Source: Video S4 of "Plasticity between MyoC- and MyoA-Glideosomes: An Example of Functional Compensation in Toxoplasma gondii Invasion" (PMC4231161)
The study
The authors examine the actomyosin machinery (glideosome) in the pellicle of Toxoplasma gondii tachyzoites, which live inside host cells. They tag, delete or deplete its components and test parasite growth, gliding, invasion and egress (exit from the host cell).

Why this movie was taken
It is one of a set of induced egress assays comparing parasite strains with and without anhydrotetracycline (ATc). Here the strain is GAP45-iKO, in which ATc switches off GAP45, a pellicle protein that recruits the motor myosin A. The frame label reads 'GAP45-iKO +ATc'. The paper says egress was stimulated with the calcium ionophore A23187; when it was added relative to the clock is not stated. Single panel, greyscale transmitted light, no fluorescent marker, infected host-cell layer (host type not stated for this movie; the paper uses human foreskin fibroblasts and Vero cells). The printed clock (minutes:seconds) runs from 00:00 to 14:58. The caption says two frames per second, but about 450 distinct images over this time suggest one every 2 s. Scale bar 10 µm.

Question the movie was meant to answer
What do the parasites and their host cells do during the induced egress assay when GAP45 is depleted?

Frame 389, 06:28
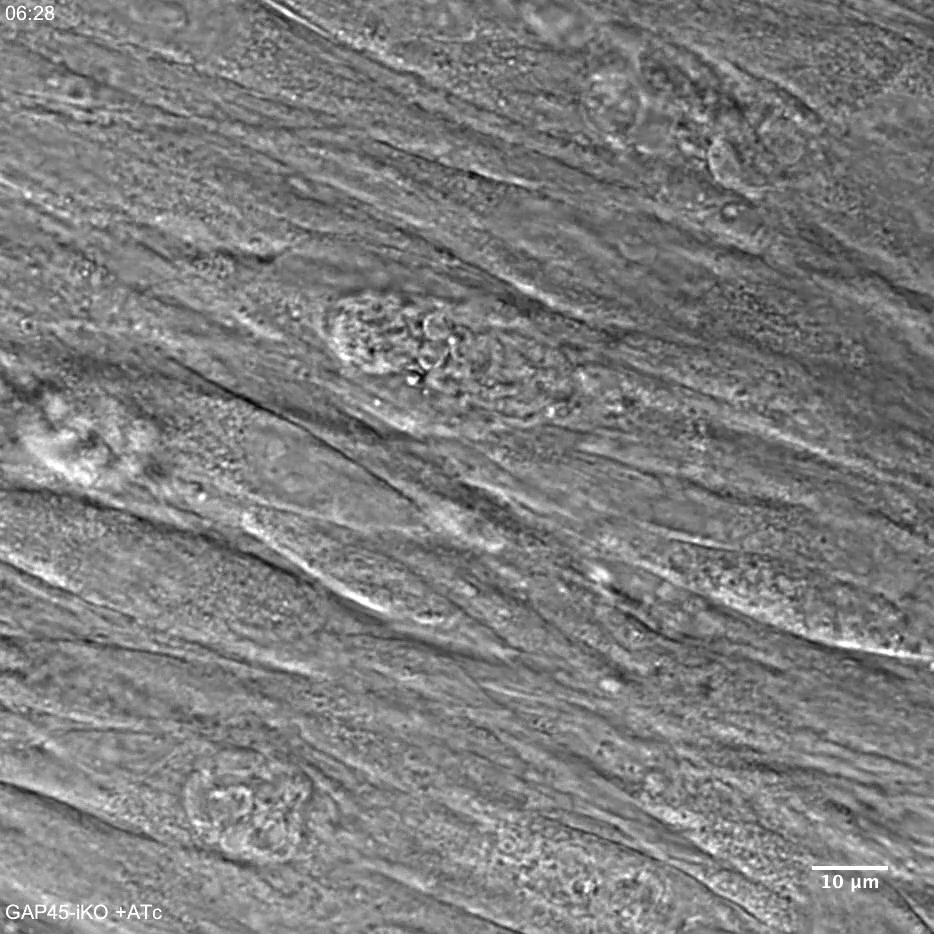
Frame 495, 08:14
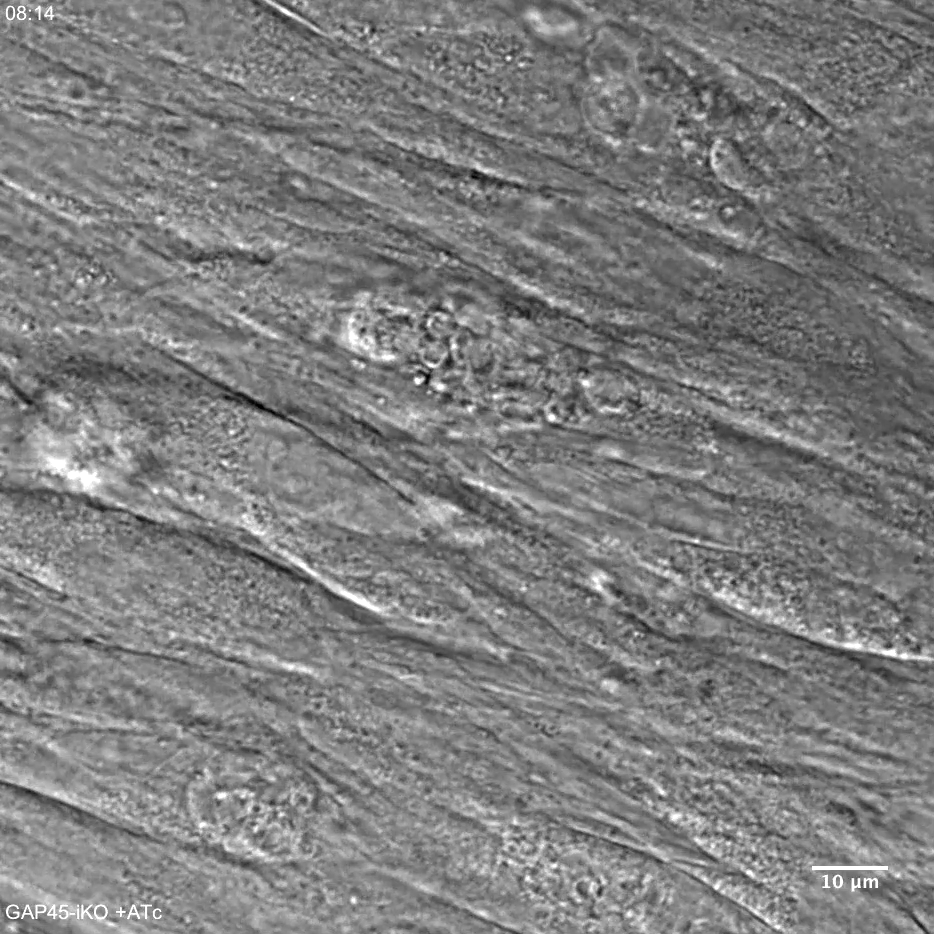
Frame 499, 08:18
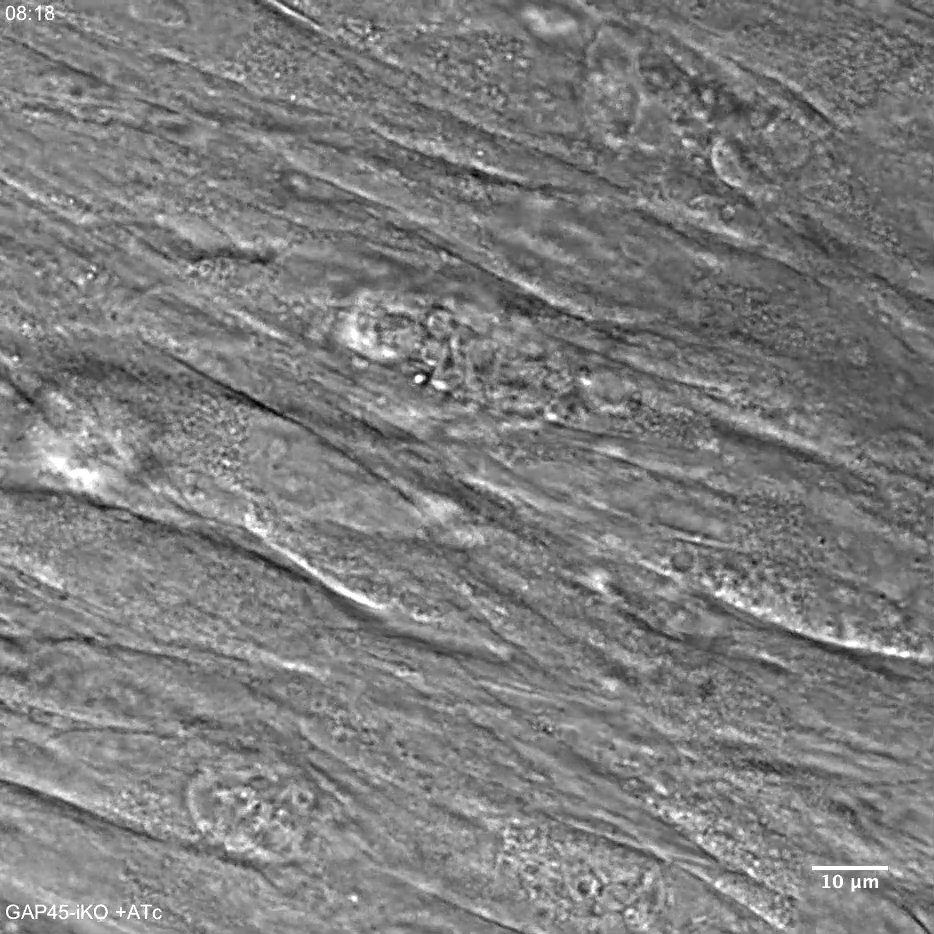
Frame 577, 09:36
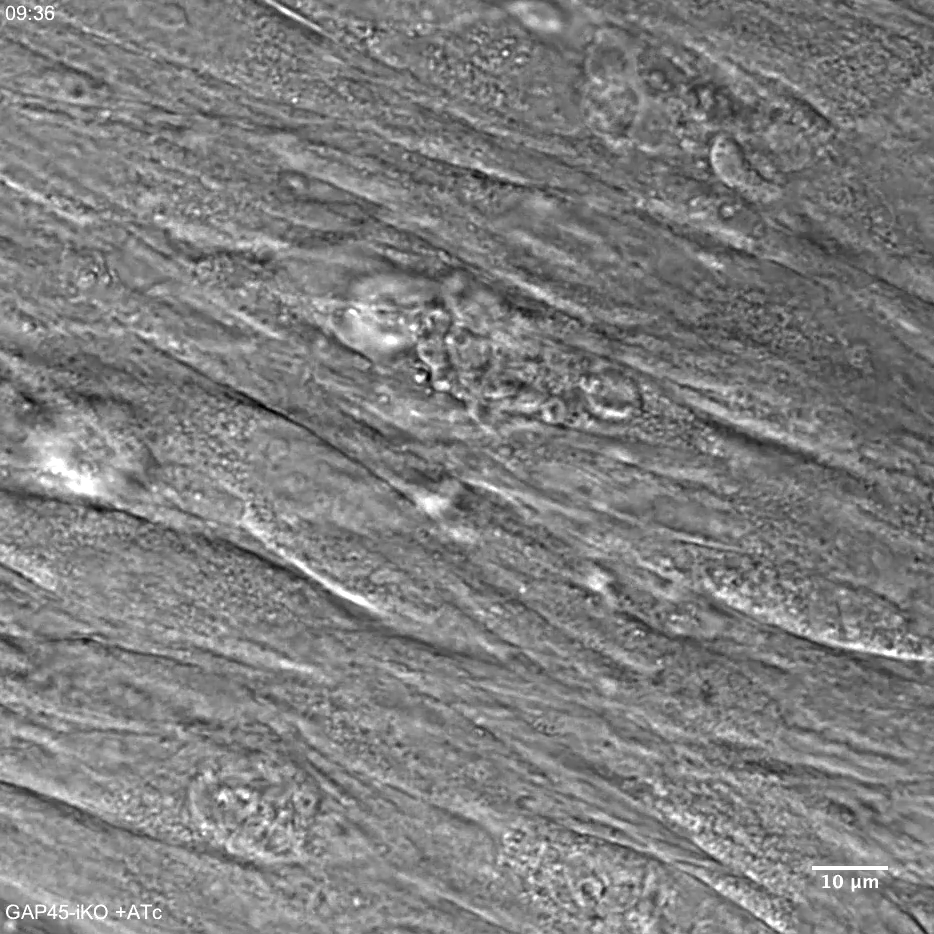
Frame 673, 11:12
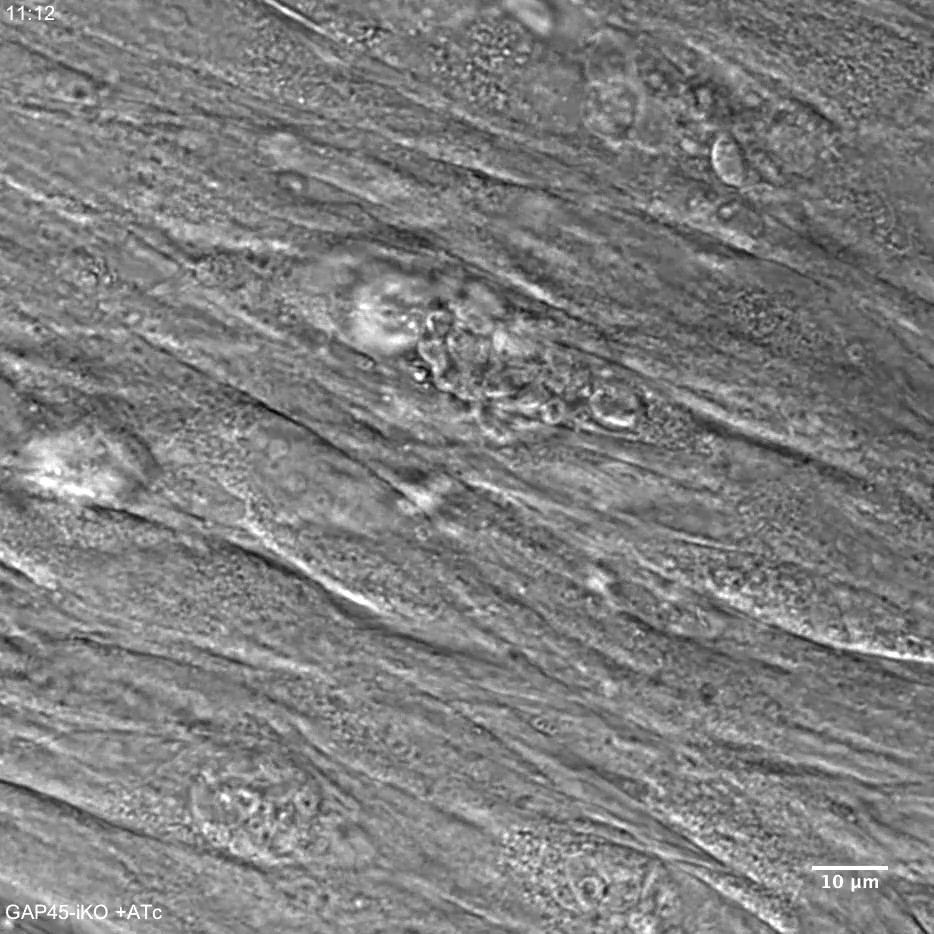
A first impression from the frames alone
Rounded bodies become distinct in order along the cell but do not disperse. Frames: rounded outlines gather beside the refractile granule by 06:00, appear toward the tapered side by about 07:40, and end as bodies of about 4 to 6 µm that keep their places. The change is slow, outlasts focus steps and is stronger than in neighbouring cells. Inference: vacuole permeabilisation or loss of parasite packing may spread along the cell, with parasites rounding as they sense the opened vacuole but failing to leave. Swollen host vesicles caused by calcium overload are an equally testable alternative. Resolving without dispersing would separate membrane opening from motile exit.

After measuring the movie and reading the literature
Trapped parasites become visible but stay put
In one host cell holding Toxoplasma without GAP45, a drug that normally triggers escape was followed by the slow appearance of separate rounded bodies, probably parasites, that mostly stayed where they were; three vacuoles in a second movie did much the same.

No test here shows that membranes opened or that the bodies carry parasite markers: the movies have no dye, reporter, PLP1 mutant or uninfected ionophore control. The one part of the idea that could be tested, an ordered spread along the cell, failed.

Toxoplasma normally leaves its host by making surrounding membranes leaky and then gliding out. GAP45 recruits the gliding motor, so its loss lets one ask what the stimulus still does.

In the central cell of Video S4 a granular mass turns into rounded outlines, first visible beside the refractile granule after about five minutes and forming a chain by 09:36. Contrast rises 1.47-1.90-fold in seven of seven bins beyond 16 µm, against 0.91-1.08 in five other regions, but not at the blunt end (0.85-1.06). The rise spans the 08:16 focus jump. Five bodies reach half-contrast at 8.5, 8.8, 8.6, 7.4 and 8.8 minutes: no front. Three of four tracked bodies move at most 0.19 µm in the last five minutes and the far oval 2.3 µm. Similarity to the 10:20 image nevertheless falls to about 0.45-0.8, so shape or focus still changes.

In Video S6, also GAP45-depleted but a double mutant, three of four measured areas resolve into clear lemon- or pear-shaped cells of parasite size. One parasite is displaced outwards, the left vacuole's rise is partly recovery from a dip at a focus change, and a granular region also rose 1.18-fold. In the four motile-strain movies parasites also become distinct, but many leave. I judge the S4 bodies to be mainly parasites (80%). Membrane opening as the cause is only about even, because host contraction happens at the same time.

The paper says only that these parasites did not egress and plots ruptured vacuoles at five minutes. The nearest paper opened reports that gap45-null parasites round up after egress; another shows ionophore-driven, PLP1-dependent leakiness without motility. What remains new is a time-lapse view of bodies becoming distinct but staying in four vacuoles: a new case of a known kind. Its modest use is a caution that a vacuole scored as not egressed may still have responded, in S4 after the five-minute endpoint. Propidium iodide or a lumen reporter over fifteen minutes, with and without PLP1, would test opening directly.

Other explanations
1. Host contraction lifts and squeezes the vacuole so existing parasites come into view, without membrane opening: about 35% as main cause. For: bright dome at the blunt end and retraction of the left cell. Against: S6 bodies change outline and spacing, not only sharpness. Not separable here.
2. Swollen host vesicles from calcium overload: about 12% for most S4 bodies. For: ionophore; pale vesicles at upper right; no parasite marker. Against: tachyzoite shape in S6; other granular areas in S4 stay 0.91-1.08x.
3. Focus jump alone: under 5%. The rise begins before and continues after the 08:16 jump.
4. Spatial wave of opening from the granule: about 3%. Unordered by two measures in S4. In S6, body half-rise is 3.7-5.7 min in the left vacuole and 3.7, 5.3 and 10.3 min in the bottom one: asynchronous, with no sequence tested.
5. True rounding through loss of pellicle cohesion, compatible with the best explanation: about 35%, untested. For: round GAP45-depleted parasites are published after egress. Against: shape before resolution is not visible, and many S6 bodies are pear-shaped.

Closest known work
Nearest: PMC3954763 (opened, keyword passages). gap45 KO tachyzoites shift from crescent to round after egress, with IMC detachment, as in an earlier knock-down (Frenal 2010, cited there, not opened). Same: GAP45 loss and rounding. Different: extracellular parasites. Left as new: time-lapse of bodies becoming distinct inside the host cell and staying.
PMC4223073 (opened, keyword passages): ionophore permeabilises cells holding CytD-immobilised wild-type but not plp1ko parasites, by propidium iodide. Membrane opening without motile exit is therefore already known. Different: drug block, fixed endpoint, no morphology.
PMC4711953 (opened, keyword passages): MyoH depletion with similar ionophore egress assays and movies; passages returned do not describe resolving bodies; its movies not seen.
Black 2000 (PMC102196): known only from its title in a reference list; not available, not read.

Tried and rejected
Ordered spread: axis kymograph, per-body contrast and per-body similarity, none ordered. Similarity to the last frame rejected for timing, since background also drifts towards its final look. Focus jump as sole cause rejected. Left cell as a second example rejected: a bright mound only. Upper-right body supportive but single. A check returned no output and was rerun shorter as a check.

